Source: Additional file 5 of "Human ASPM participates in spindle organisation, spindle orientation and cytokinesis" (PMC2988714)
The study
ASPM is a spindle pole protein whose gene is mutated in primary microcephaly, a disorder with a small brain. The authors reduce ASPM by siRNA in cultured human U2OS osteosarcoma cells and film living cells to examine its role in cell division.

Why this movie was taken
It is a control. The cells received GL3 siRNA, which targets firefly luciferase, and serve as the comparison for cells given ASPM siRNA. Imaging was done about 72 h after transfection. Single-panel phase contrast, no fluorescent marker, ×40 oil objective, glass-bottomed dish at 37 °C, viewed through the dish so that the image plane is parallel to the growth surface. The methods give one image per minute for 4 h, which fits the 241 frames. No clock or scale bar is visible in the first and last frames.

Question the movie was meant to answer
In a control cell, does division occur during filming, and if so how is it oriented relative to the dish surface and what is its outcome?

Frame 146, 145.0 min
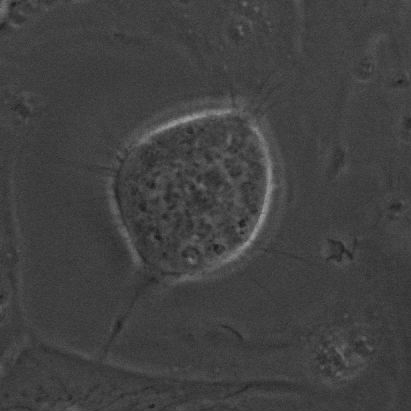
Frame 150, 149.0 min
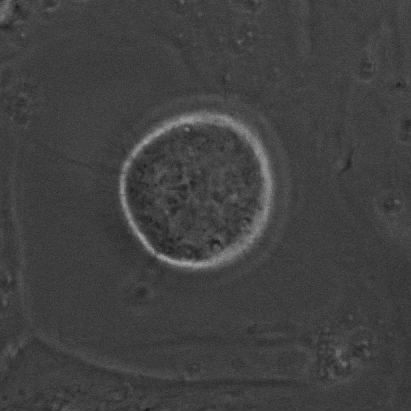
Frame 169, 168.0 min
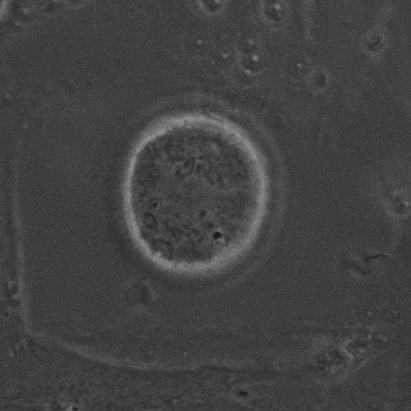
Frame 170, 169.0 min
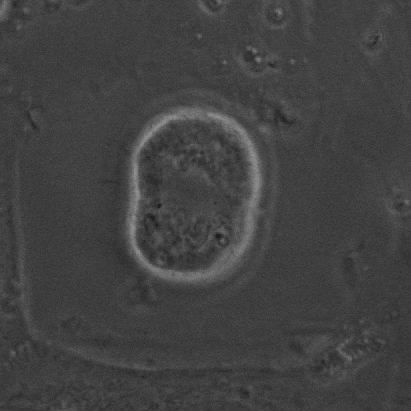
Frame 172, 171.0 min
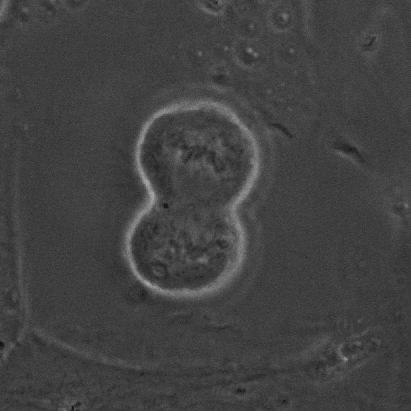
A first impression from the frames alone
Daughters respread along the mother's old retraction-fibre tracks. Seen: at 144-145 min the rounding mother has a long lower-left tether ending at a neighbour border, a short fibre on its right flank, and a faint fibre on the left that persists at 149-150 min. After division, the lower daughter's first expanding end (184 min) and its thin fibre (185-188 min) point to almost the same border point as the tether. Its right-hand tongue (186-198 min) leaves at nearly the position and angle of the right-hand fibre. The upper daughter's long left process (189-196 min) grows close to the left fibre. Known: in other adherent cells, retraction fibres keep adhesion through mitosis and guide respreading. Inference: the mother's footprint sets where each daughter protrudes, and fibres lost from view at rounding may only have left focus. The notes mention fibres as a vague possibility but never match three sites.

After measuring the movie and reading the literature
Daughters partly respread along their mother's attachment fibres
In one control division, three of six daughter outgrowths returned to places where the mother had been tied down, although one of those ties had disappeared before division and the other outgrowths matched no tie.

What cannot be tested comes first: this is one division, with no adhesion label, no cut fibre and neighbours on all sides. Position can be measured; cause cannot.

A cell that rounds up to divide stays tied to the dish by thin retraction fibres. The first reader proposed that this control cell's daughters regrew along three of them.

The three matches exist. The mother has a lower-left tether ending at a neighbour's border, a right fibre and a left fibre. Later the lower daughter's thin fibre ends 2.8 px from the old tether line, its right tongue lies 9-11 px from the right fibre, and the upper daughter's left process has its tip 3-4 px from the left fibre. Regional shifts are of similar size, but simulated drift of 6 px keeps all three matches in 97% of draws.

The list was selective. Only 3 of 6 marked fibres are revisited and only 3 of 6 protrusions match: the upper-right fan and a faint lower-right fibre gain nothing, and three protrusions lie over 60 px from any marked fibre. Rotating the fibres gives p of 0.01-0.03 at tight tolerances, but 0.09-0.11 and 0.41 at looser ones. Sites were marked after viewing, and rotation does not model free space.

One part of the account is probably wrong. The lower-left tether did not merely leave focus: its signal drops to background in a minute while the left and right fibres stay sharp, and a blob appears where a recoiling tether would end. The line stays near background for about 38 min. The lower daughter first spreads near the blob's site, a ruffle crosses the old path, and then a thin fibre reaches the border. This is most likely a new fibre to an old place. A residual adhesion could explain it, but so could the neighbour's border, where the tether first formed.

The other movies cannot test this: S6 is a failing vertical division without a fibre-matched process, S7 an apoptotic cell.

The source paper uses the movie only to show symmetric division; Fig. 4A skips both relevant stages, and Fig. 3 has no live imaging. The phenomenon is established: PMC7614879 states that daughters respread along retraction fibres into the mother's footprint, and PMC10920918 shows the anchoring integrin sites becoming focal adhesions when daughters arrive.

Verdict: a partly confirmed, ordinary example of known behaviour. What remains unusual is one event, the return to the end of a tether that had apparently snapped. Deciding it needs an integrin label and single-fibre cutting in isolated cells.

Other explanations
(a) Shared geometry: mother and daughters sit in the same gap bounded by neighbours, and the tether formed where the mother had touched a neighbour (frames 110-147). For: the lower-left end lies on that border both times. Against: the right and left fibres lie over open ground. The rotation null does not test this rival, since it ignores free space. Probability of being the main cause: 0.35.
(b) Chance: each daughter puts out left and right processes, so some fall near six fibres. For: 3 of 6 unmatched, post hoc marking, p rising to 0.09-0.41 at loose tolerances. Against: p 0.01-0.03 at tighter tolerances. Probability: 0.25.
(c) The frame-186 line is the same tether returning to focus. Against: abrupt loss with neighbouring fibres sharp, the blob, and a ruffle before the fibre. Probability: 0.1; a thread too thin to see is not excluded.
(d) The frame-186 fibre is a fresh retraction fibre left as the ruffle of frames 184-185 drew back. For: order of events. Probability: 0.6. (c) and (d) concern only the lower-left site and are compatible with the main explanation or with (a).

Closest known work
Nearest: PMC7614879 (passages opened): MCF10A cells; states that daughters respread along retraction fibres to reoccupy the mother's footprint, citing Dix 2018 and Mali 2010, and measures footprint overlap. Severed fibres go with escape from the footprint. Same: the phenomenon. Different: breakage seen in fixed cells; here one tether disappears live in a U2OS cell and its site is still revisited.
PMC10920918 (passages opened): C2C12 cells; integrin alphaVbeta5 scaffolds that anchored mitotic retraction fibres become focal adhesions when respreading daughters reach them. Same: site reuse. Different: molecular labels; no single lost tether followed in the passages read.
PMC10165398 (passages opened): HeLa; mitotic retraction-fibre tips stay in place and are said to guide respreading.
Dix 2018 and Mali 2010 were not found by search and not opened.
Left as new: only the single event of return to a lost tether's end, cause unknown.

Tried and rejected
Phase-correlation registration on four regions: inconsistent shifts because neighbours and debris move; positions were left uncorrected and drift was tested by jitter instead. Polar map of fibre score against change around the mother: centre estimate a little off and daughter displacement by cytokinesis dominated, so no statistic was taken. The line scores for the upper-right and right sites in late frames were not interpreted because other structures cross them. Tolerance sweep: the match is not significant at loose tolerances (p 0.09-0.41), and only 2 of 6 pass the strictest. S6 as a repeat: unsuitable division.

